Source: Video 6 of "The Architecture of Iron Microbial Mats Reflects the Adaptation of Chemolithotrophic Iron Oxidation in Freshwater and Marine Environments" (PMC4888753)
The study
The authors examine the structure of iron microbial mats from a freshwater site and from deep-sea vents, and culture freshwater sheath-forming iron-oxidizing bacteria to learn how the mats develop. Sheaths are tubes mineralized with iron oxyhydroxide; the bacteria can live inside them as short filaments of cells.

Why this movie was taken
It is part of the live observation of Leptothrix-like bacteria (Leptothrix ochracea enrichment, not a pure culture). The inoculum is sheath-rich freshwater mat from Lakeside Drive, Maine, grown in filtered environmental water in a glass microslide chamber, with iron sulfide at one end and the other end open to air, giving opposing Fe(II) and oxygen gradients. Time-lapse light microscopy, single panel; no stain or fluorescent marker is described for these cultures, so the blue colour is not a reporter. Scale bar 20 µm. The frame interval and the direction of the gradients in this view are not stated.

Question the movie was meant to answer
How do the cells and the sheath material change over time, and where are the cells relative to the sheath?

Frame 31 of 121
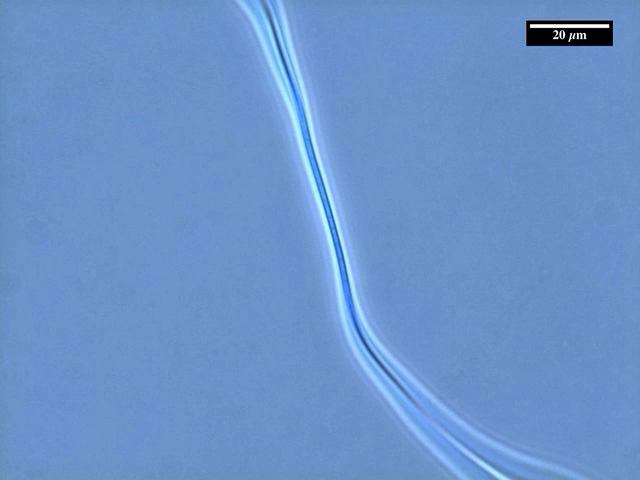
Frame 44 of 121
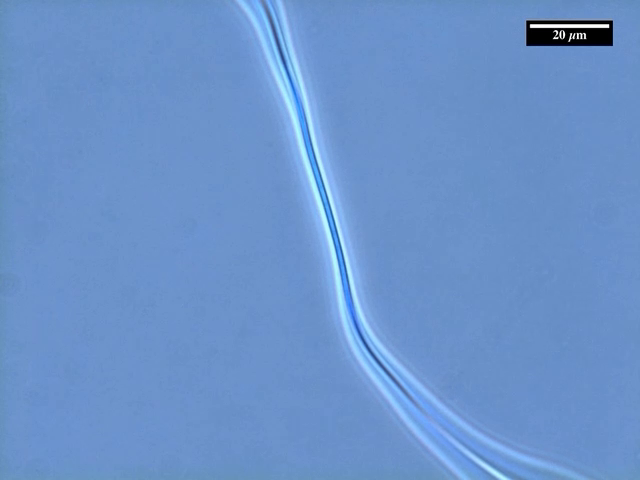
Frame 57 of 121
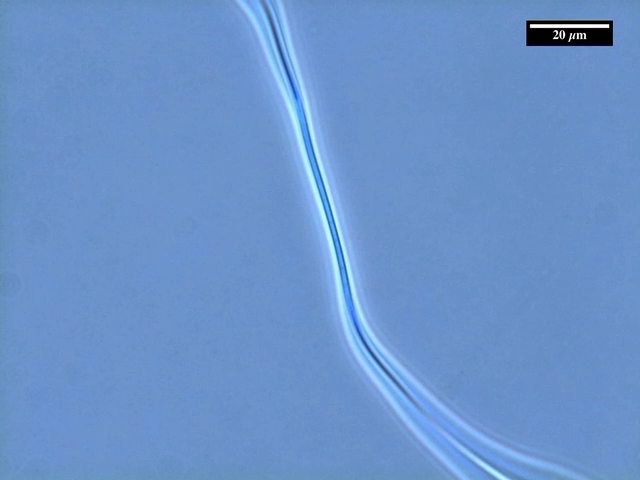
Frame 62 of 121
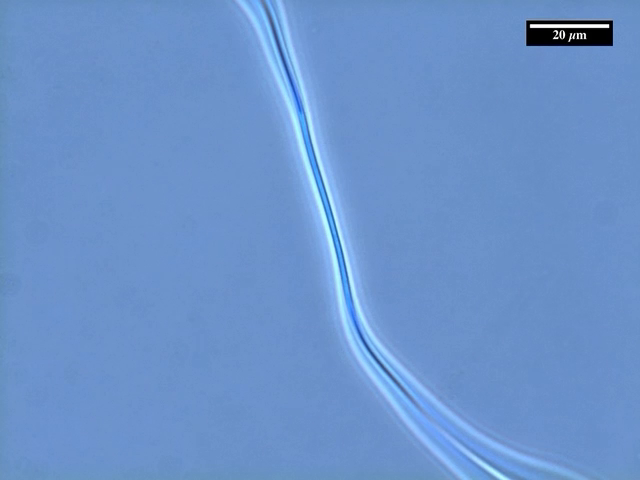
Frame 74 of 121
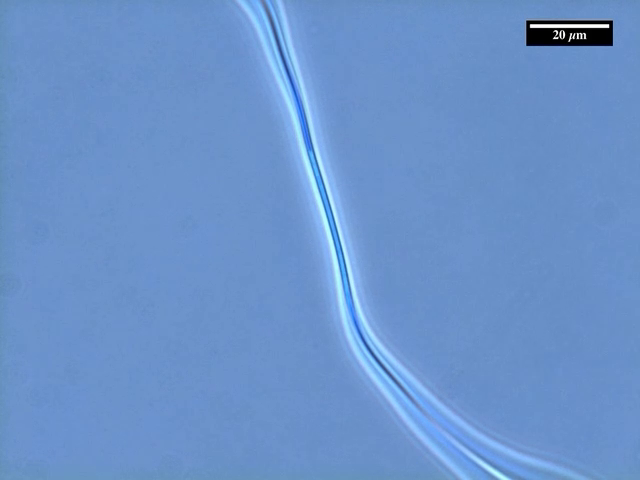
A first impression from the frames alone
A whole chain of cells slides out of a stationary sheath without measurable elongation. Seen in frames: the boundary between the paler septate core and the darker unmarked core moves only toward the bend. The septa ahead keep pace and the last cells keep their spacing, while the tube keeps its course. Inference: growth of these cells cannot draw their own rear end forward, so the chain must be propelled against the tube or carried through it. The background says cells can live in sheaths but gives no means of moving through them. Motion could therefore be decoupled from growth, which would explain how few cells leave so much empty sheath. The propulsive mechanism is not visible.

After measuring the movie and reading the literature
Bacterial chain slides whole through its sheath
In all three filmed chains where it could be checked, iron-oxidizing bacteria moved as one train through the rusty tube they make, leaving empty tube behind without measurable lengthening; this is real, but the source paper and earlier papers already describe it.

What drives the motion could not be tested: there is no block of secretion or division, no flow tracer and no timestamp. What the cells do could be measured, in three chains.

The first reader saw a chain of cells slide through a tube without lengthening. The pixels bear this out. A kymograph along the tube core shows the rear end and the septa as near-parallel lines heading for the bend. The rear covers about 69 µm between frames 36 and 121 (scale). Septa ahead travel at the same speed in each stretch: about 2.8, 3.05 and 2.8 pixels per frame, against 2.8, 3.07 and 2.8 for the rear. Stretch is within 0.12% per frame in 15 of 15 short windows, averaging zero, and the same fit recovers artificial stretches of 0.1-0.4%. Some readings lean the other way: the rear half gave up to +0.16% in frames 59-72 and the front half down to -0.1%. They oppose each other and do not persist, so small local differences remain possible. The tube moves sideways by less than a pixel. Jumps near frames 43, 73 and 104 affect the whole chain and look like missing frames.

Two of two testable sister movies agree. In Video 4 tip and rear each advance about 19 µm per frame and the chain stays about 143 µm long, except in frame 5, where the tip is blurred and reads short. In Video 5 tip and septa share one speed and the late rear is close. Video 7 is too coarse.

So these three chains translate as units. Growth from an anchored rear, drift and a wave of lysis do not fit; a sliding tube is very unlikely; flow is unlikely but untested. Secretion cannot be told from surface motors. If Video 6 runs at Video 4's pace it lasts about five minutes (inference), so the absence of elongation is expected of any bacterium. Motion may still depend on iron oxidation and secretion.

None of this is new biology. The source paper says cells rapidly leave empty sheath at the trailing end, cites these videos, gives 19 µm/min for Video 4, and discusses self-propulsion by extruding sheath; Figure 9A shows it. Kunoh et al., the nearest other paper opened, credit van Veen and colleagues with chains leaving their sheath at 1-2 µm/min. Vesenka et al. 2018 is described as showing filaments moving while making a trailing empty tube. I could open neither original. The addition is only a bound on strain.

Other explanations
1. Growth pushes the chain from an anchored rear: needs speed rising from zero at the rear; rear and septa move nearly equally, with at most about 4% difference. Under 1%.
2. The tube slides and cells are fixed: bends stay in place and cells move in the camera frame; in Video 5 laid-down curves remain. Axial tube motion was tested only by weak texture. About 2%.
3. Stage drift or focus: drift would move tube and chain together; lateral shift below 1 px. Under 1%.
4. A front of lysis or mineralization sweeping past stationary cells: septa ahead move at its speed. Under 1%.
5. Passive carriage by flow through the tube: NOT TESTED. About 5%; against it, tips in Videos 4-5 advance into open water, and the paper reports directional growth toward oxygen.
6. Sheath secretion pushing the cells versus surface motors or pili pulling on the sheath: both are active motility; these movies cannot separate them.

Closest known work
Nearest: PMC4888753 (source; passages opened): same event, videos and motility inference; only the strain measurement is left as new.
Nearest other paper opened: PMC5037351 (Kunoh 2016; passages): cites van Veen et al. 1978 that about 10 L. ochracea cells left their extending sheath at 1-2 µm/min and then made new sheath; gives division-driven 0.01-0.04 µm/min in L. cholodnii. Same phenomenon, slower rate.
PMC281433 (van Veen 1978): tried, not in the open collection; known second-hand.
Vesenka et al. 2018, "A model for sheath formation coupled to motility in Leptothrix ochracea": not opened, not returned by search. PMC13386937 (passage opened) says it showed filaments of 10-20 cells moving in water while excreting nanofibrils, with a trailing empty mineral tube; whether it measured strain is unknown.
PMC11412304 (passage opened): sheath production may assist and direct filament motility.
PMC8264430 (passages opened): L. cholodnii filaments elongate by growth; different species and mode.
PMC3060100 (passages opened): over 90% of sheaths empty.

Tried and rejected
Rear speed surges at 73-74 and 104-105: rejected as missing frames, the whole chain jumps together. Speed variation 2.8-3.6 px/frame over time: shared by all cells, and windows spanning a jump read high, so frame timing cannot be excluded. Small positive strain at the rear half and negative at the front half: opposite signs, not steady in time; not pursued as growth. Video 5 apparent tip halt near frame 73 (s about 760): focus change on the dark core; a fainter tip continues. Video 4 frame 5 shortening: blurred tip. Windows behind the rear in Video 6 mostly give about zero speed, as a negative control should.

